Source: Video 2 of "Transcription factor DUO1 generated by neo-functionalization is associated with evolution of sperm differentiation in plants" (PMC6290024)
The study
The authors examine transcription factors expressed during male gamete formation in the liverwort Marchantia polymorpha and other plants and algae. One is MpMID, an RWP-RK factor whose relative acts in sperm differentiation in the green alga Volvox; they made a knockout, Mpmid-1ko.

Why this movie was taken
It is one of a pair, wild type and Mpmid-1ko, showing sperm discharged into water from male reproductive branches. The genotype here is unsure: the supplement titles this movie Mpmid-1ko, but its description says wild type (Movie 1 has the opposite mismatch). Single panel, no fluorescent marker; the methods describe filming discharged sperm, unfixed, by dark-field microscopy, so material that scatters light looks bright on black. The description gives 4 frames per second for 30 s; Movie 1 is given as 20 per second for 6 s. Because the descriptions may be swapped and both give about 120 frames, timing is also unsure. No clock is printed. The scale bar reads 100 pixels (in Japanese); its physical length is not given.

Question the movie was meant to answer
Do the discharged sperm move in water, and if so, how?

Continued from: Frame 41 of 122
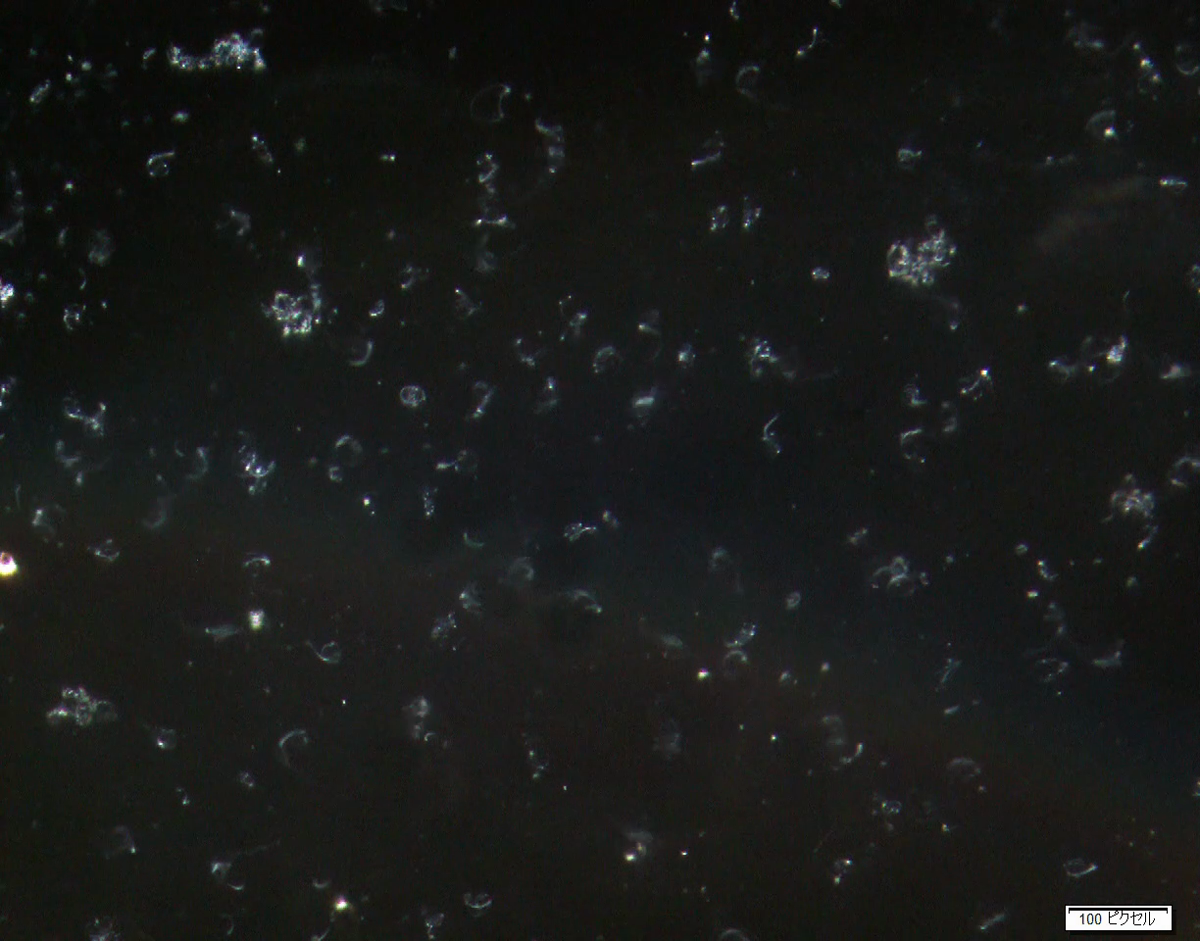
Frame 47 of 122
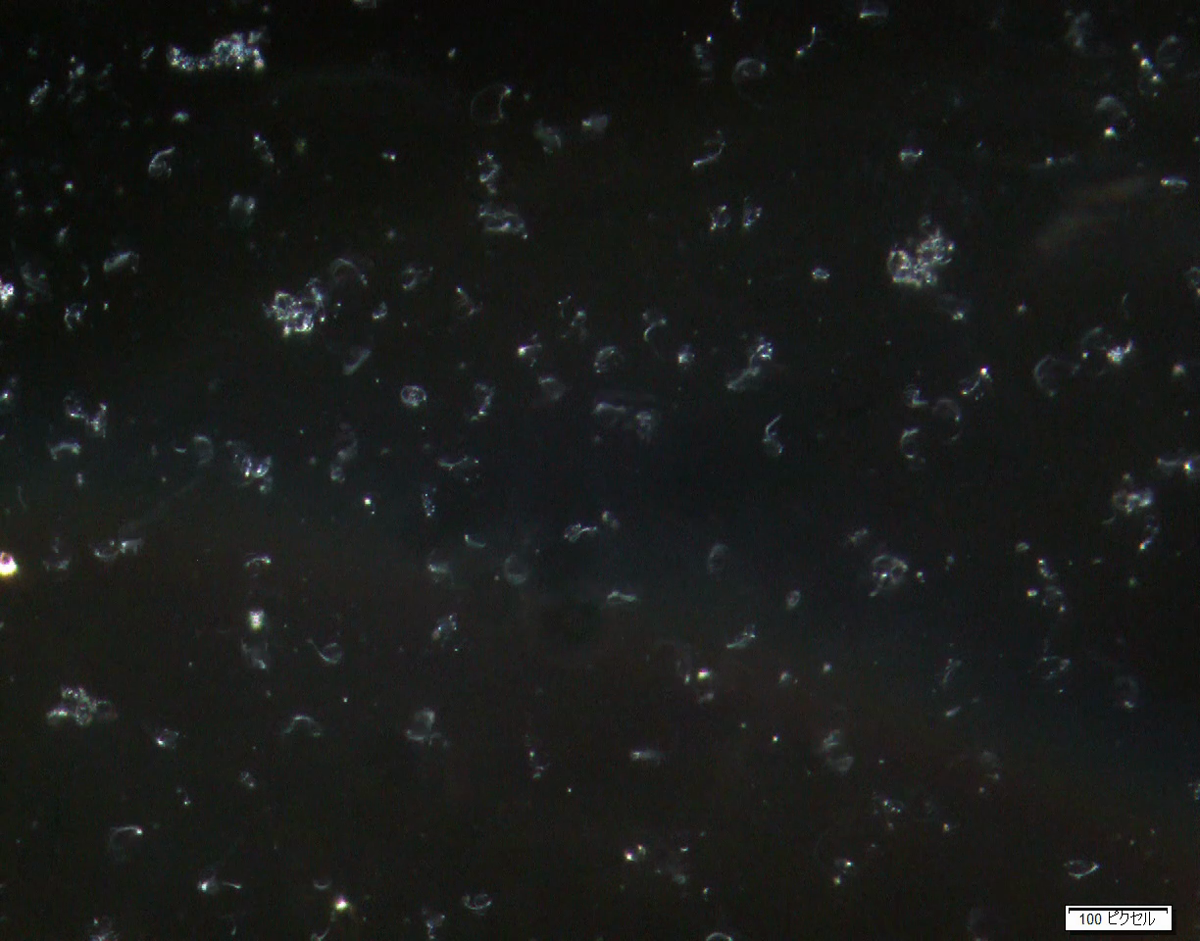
The free sperm keep swimming, and one now shows what is probably a flagellum trailing behind it. A hazy crescent left of the central group travels about one body length in small, even steps and closes on a stationary cell, while a faint thread behind it reaches back toward an arc-shaped sperm that stays put. The thread becomes longer and clearer as the crescent advances. In *Marchantia*, the two long flagella can trail alongside the body, but this could also be a strand linking the two cells.

The sperm above the left-central clump opens into an arc and shifts away by about two body lengths, bending clockwise. Some haze remains between them, so if it was held at all, the tether was loose or long.

Another sperm swings from beside a bright granule to beneath it, and above the central group two overlapping bodies separate. The ring- and hook-shaped sperm still do not travel, so motility remains mixed.

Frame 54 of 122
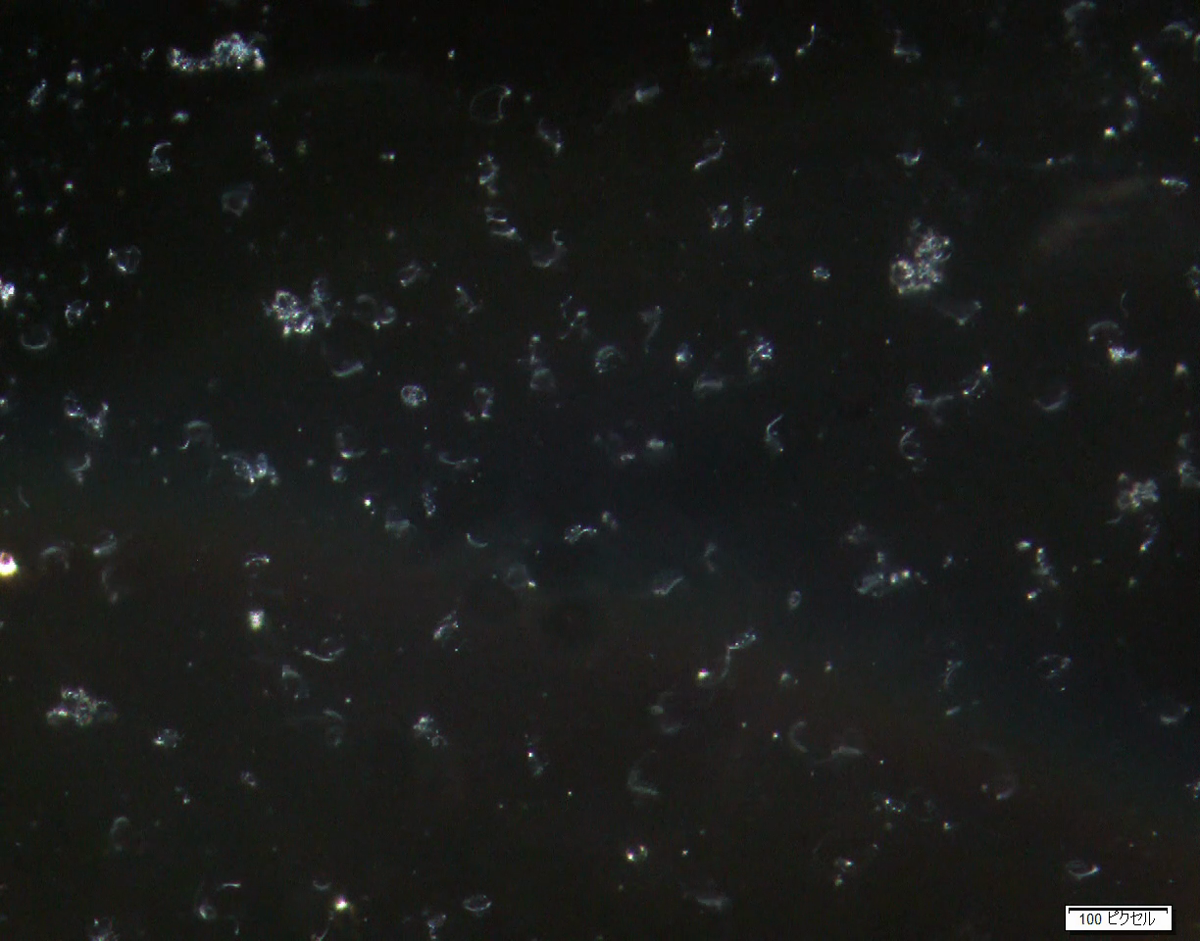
Free sperm continue to swim on separate headings, and contacts with groups again come apart. Below the central group, three near neighbours differ: one hazy crescent travels about two body lengths toward the left-central clump in steady steps, one mostly turns in place, and a third moves off the other way by over a body length, changing from bar to arc to hook. This again fits independent flagellar thrust with rolling, not flow.

One sperm leaves the lower end of the short chain, while an arc-shaped cell slides away from the left-central clump and ends against a small body beyond it, so any tether there was probably absent or temporary. Two sperm in the central group shift together by roughly a body length; they may be entangled, or simply share a heading.

The large upper-right clump turns counter-clockwise by nearly 20 degrees as one body, while specks and static cells nearby hold still. Beating sperm trapped in it are the likeliest motor, pushing off-centre like oars on one side of a raft.

The thread behind the left-hand crescent is no longer clear, so a lasting strand between those cells seems less likely, although defocus could hide it. The small ring-shaped sperm remains still.

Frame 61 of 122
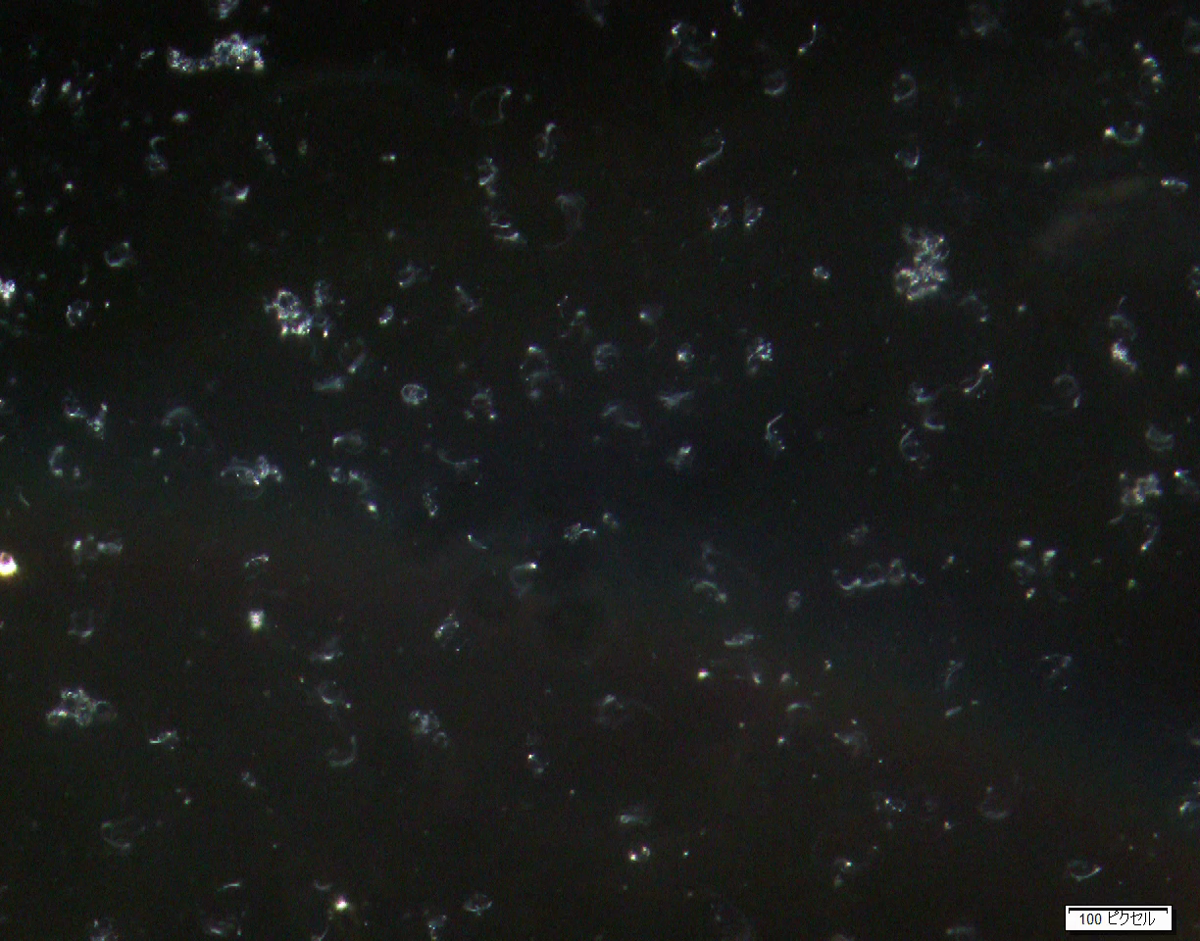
The free sperm go on swimming under their own flagellar thrust, and cells that looked linked come apart. The two central sperm that had moved together now split, one heading up and the other slightly down and away until more than a body length separates them. They were therefore probably close neighbours on similar headings, not firmly entangled as I allowed. Near the left-central clump, the arc-shaped sperm leaves the small body it had reached and travels more than a body length toward another crescent, so that contact was also brief.

Below the central group, a hazy sperm advances one to two body lengths in steady steps with a faint curved thread behind it, probably a trailing flagellum. Another creeps around the bright granule toward a stationary cell, either swimming past or pivoting on a loose attachment.

A nearby bright-tipped cell mostly turns in place, and the ring-shaped sperm is still static. The swimmers show no obvious loss of vigour by mid-movie, though motility remains mixed.

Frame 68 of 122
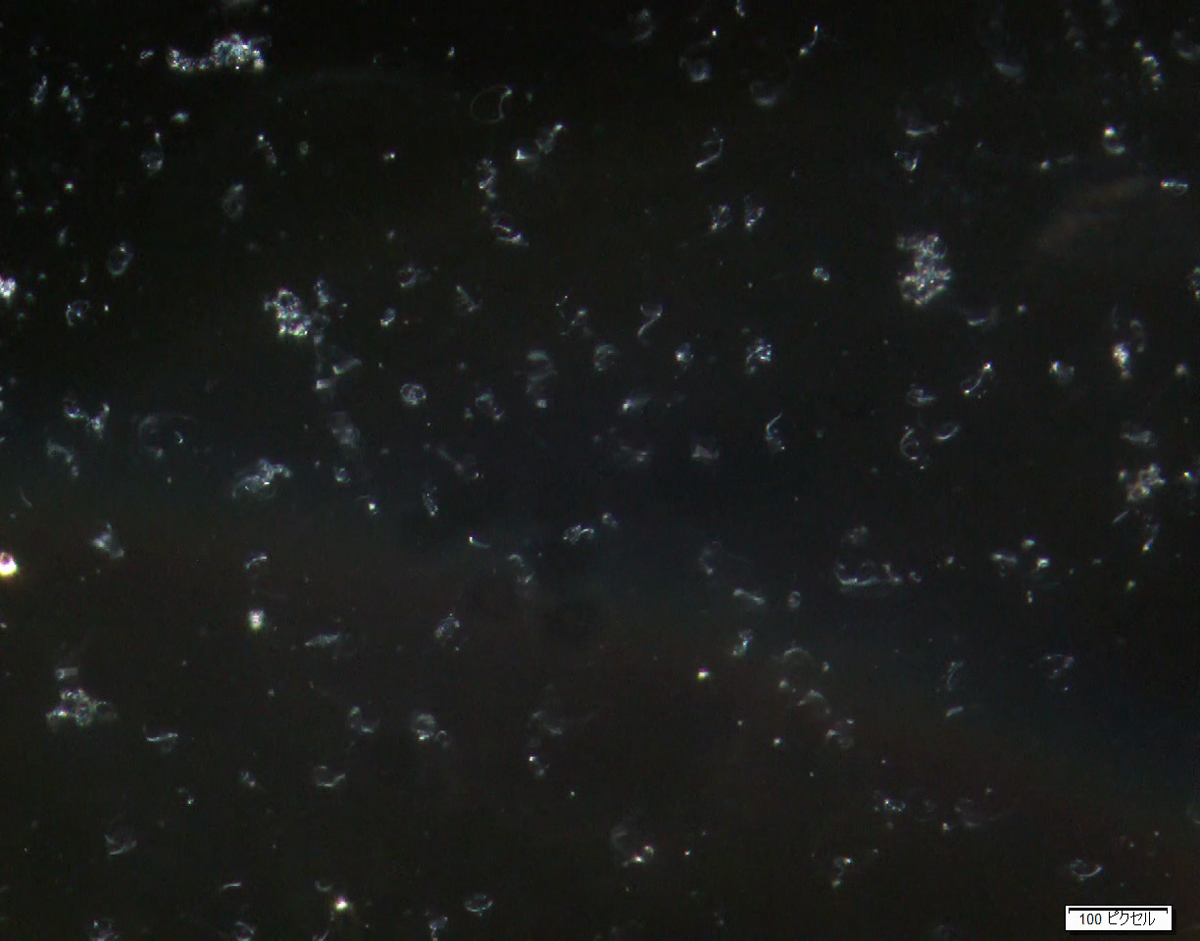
The free sperm keep swimming, and some now trace curved paths. Of the two central sperm that had split, the one that had headed up swings round counter-clockwise, descends and moves back the other way, while its former partner mostly turns in place. A third sperm glides in from the side by nearly two body lengths until it lies above the turning one. These sperm are therefore steering independently, probably through asymmetric flagellar beating or hydrodynamic interaction with the nearby glass; in mouse, sperm that do not roll likewise swim in circles set by the asymmetry of their beat (PMC4354980).

Below the central group, the sperm with the faint thread advances about two body lengths. The thread is still faintly visible at its rear, which strengthens the reading of a trailing flagellum. Above the group, a broad, hazy sperm travels diagonally by two or more body lengths and ends as a compact bright body beside a stationary curved cell; it has arrived too recently to show whether it will stick.

The arc-shaped sperm near the left-central clump has met the crescent ahead of it, and the pair turns with little net travel. The bright-tipped cell also mostly turns in place, and the ring-shaped sperm remains still, so motility stays mixed.

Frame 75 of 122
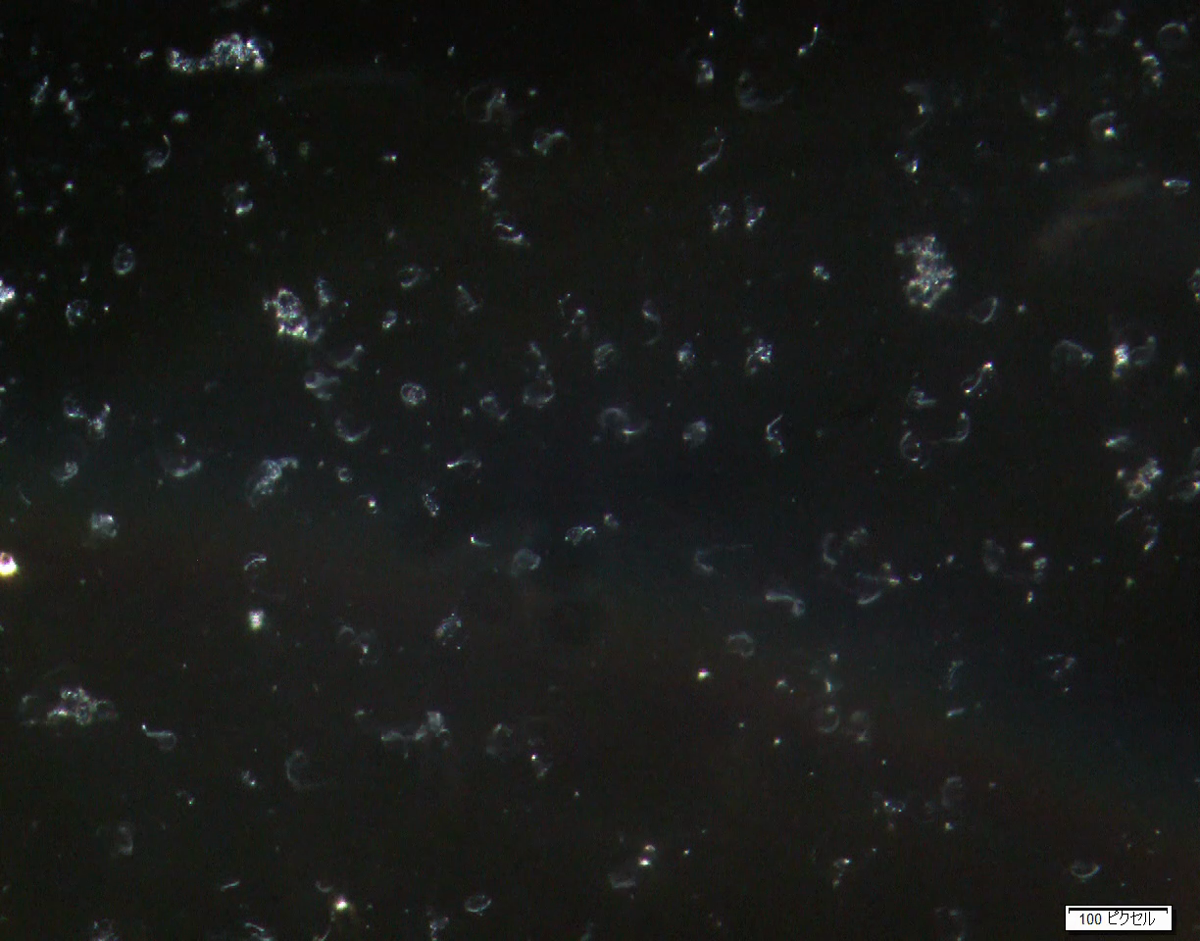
Free sperm keep swimming, and their flagella also carry them around obstacles and away from contacts. The compact bright body that had just arrived beside the curved cell above the central group is no longer there, and a sperm now overlaps the thin looped cell about two body lengths away. It is probably the same cell, so it did not stick.

At the lower-left clump, a hazy sperm slides from the top to the left edge, with a faint arc spread over the clump, perhaps its flagella. Another, left of the central group, swings from beside a small stationary cell to beneath it, either skirting or pivoting about it. Below the group, the sperm with the thread probably continues away from the bright granule by about a body length, and another closes on a granular cell.

The pair near the left-central clump mostly tilts and opens in place, as does the bright-tipped cell. The ring-shaped sperm remains still, so the mixed motility persists without obvious decline.

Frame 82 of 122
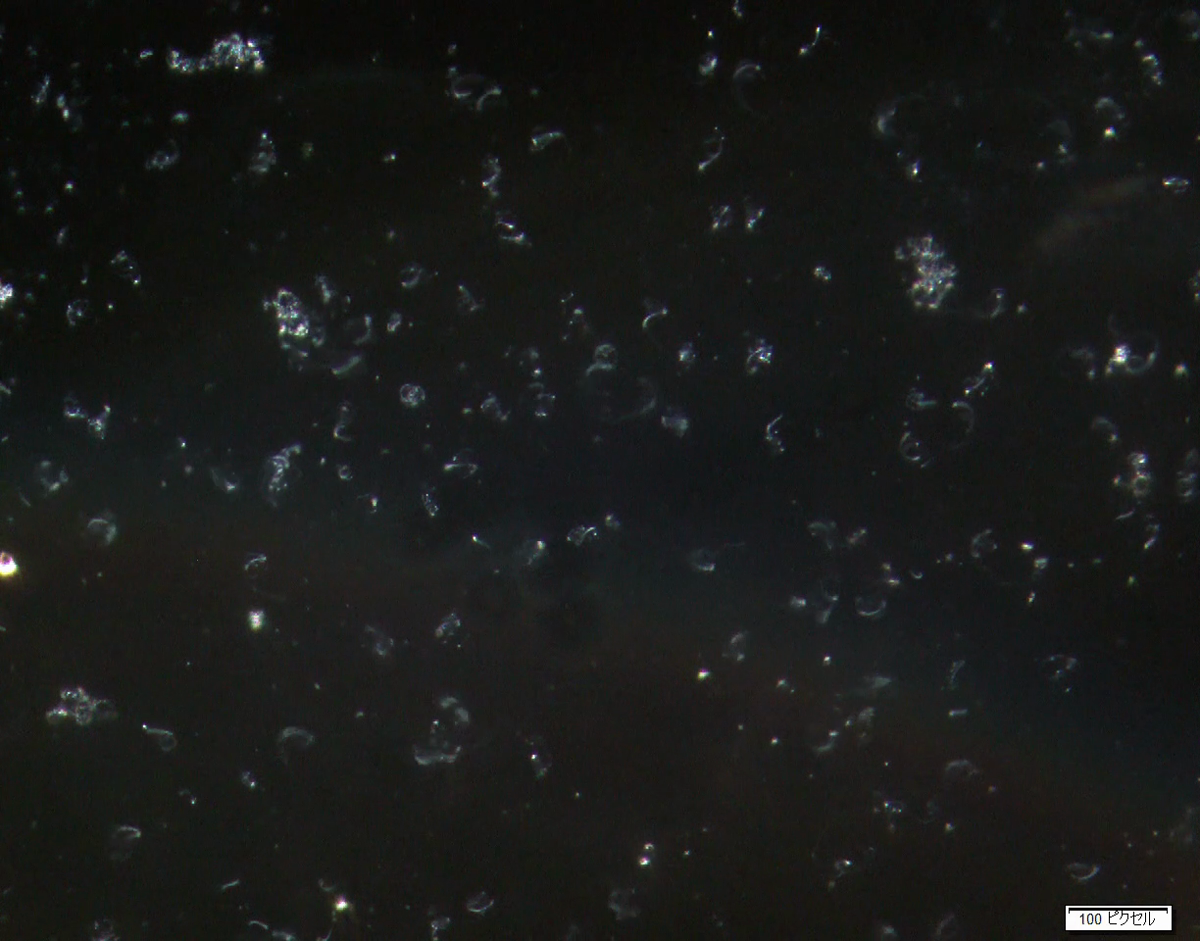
The free sperm keep swimming, and two now converge from opposite sides on the granular cell below the left-central region. One comes in from the right by about two body lengths in steady steps, the other advances less far from the left, and they end overlapped as a bright arc beneath it. Opposed travel over such a short distance again points to flagellar thrust rather than flow. Whether they adhere is not yet clear.

In the central group, one crescent spreads into a faint curve about three coil diameters across, which fades by the end. This is probably flagella sweeping out behind a turning cell, though two cells drawing apart or a brief uncoiling are also possible.

Near the left-central clump, the pair that had mostly tilted in place now shifts upward by about a body length, still close together. The sperm at the lower-left clump's edge swims straight on and leaves the field, so rounding the clump did not trap it. The ring-shaped sperm remains still, and motility stays mixed.

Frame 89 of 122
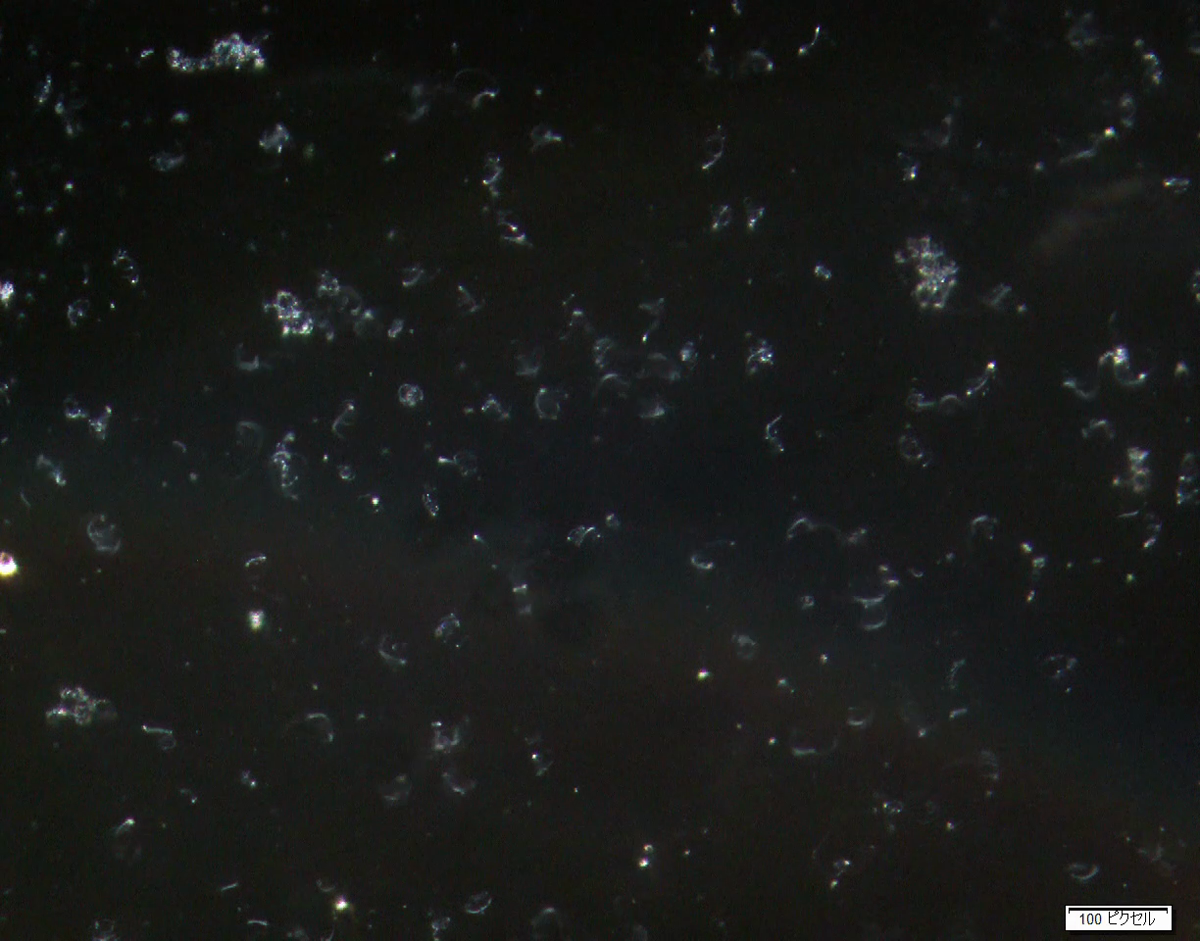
The sperm that had converged on the granular cell below the left-central region part again, so that meeting did not bind them either. The bright arc beneath the granular cell breaks into two crescents, one clear of it to the left and one to the right. The granular cell itself swings clockwise part of the way around a small body beside it, so it is probably a beating sperm held at one point, not an inert grain.

Below the central group, another sperm descends about one and a half body lengths in even steps, passing from compact patch to ring, crescent, hook and bar. Such steady travel through changing outlines again suits a coil rolling under continuous flagellar thrust. A crescent also climbs past the elongated granular cell, and a hook-shaped one appears left of the left-central clump, having left its lower edge, which is now bare.

The wide faint curve in the central group returns briefly, then gives way to overlapping crescents that spread apart. This makes two cells drawing apart more plausible, though swept flagella remain possible. The ring-shaped sperm is still stationary.

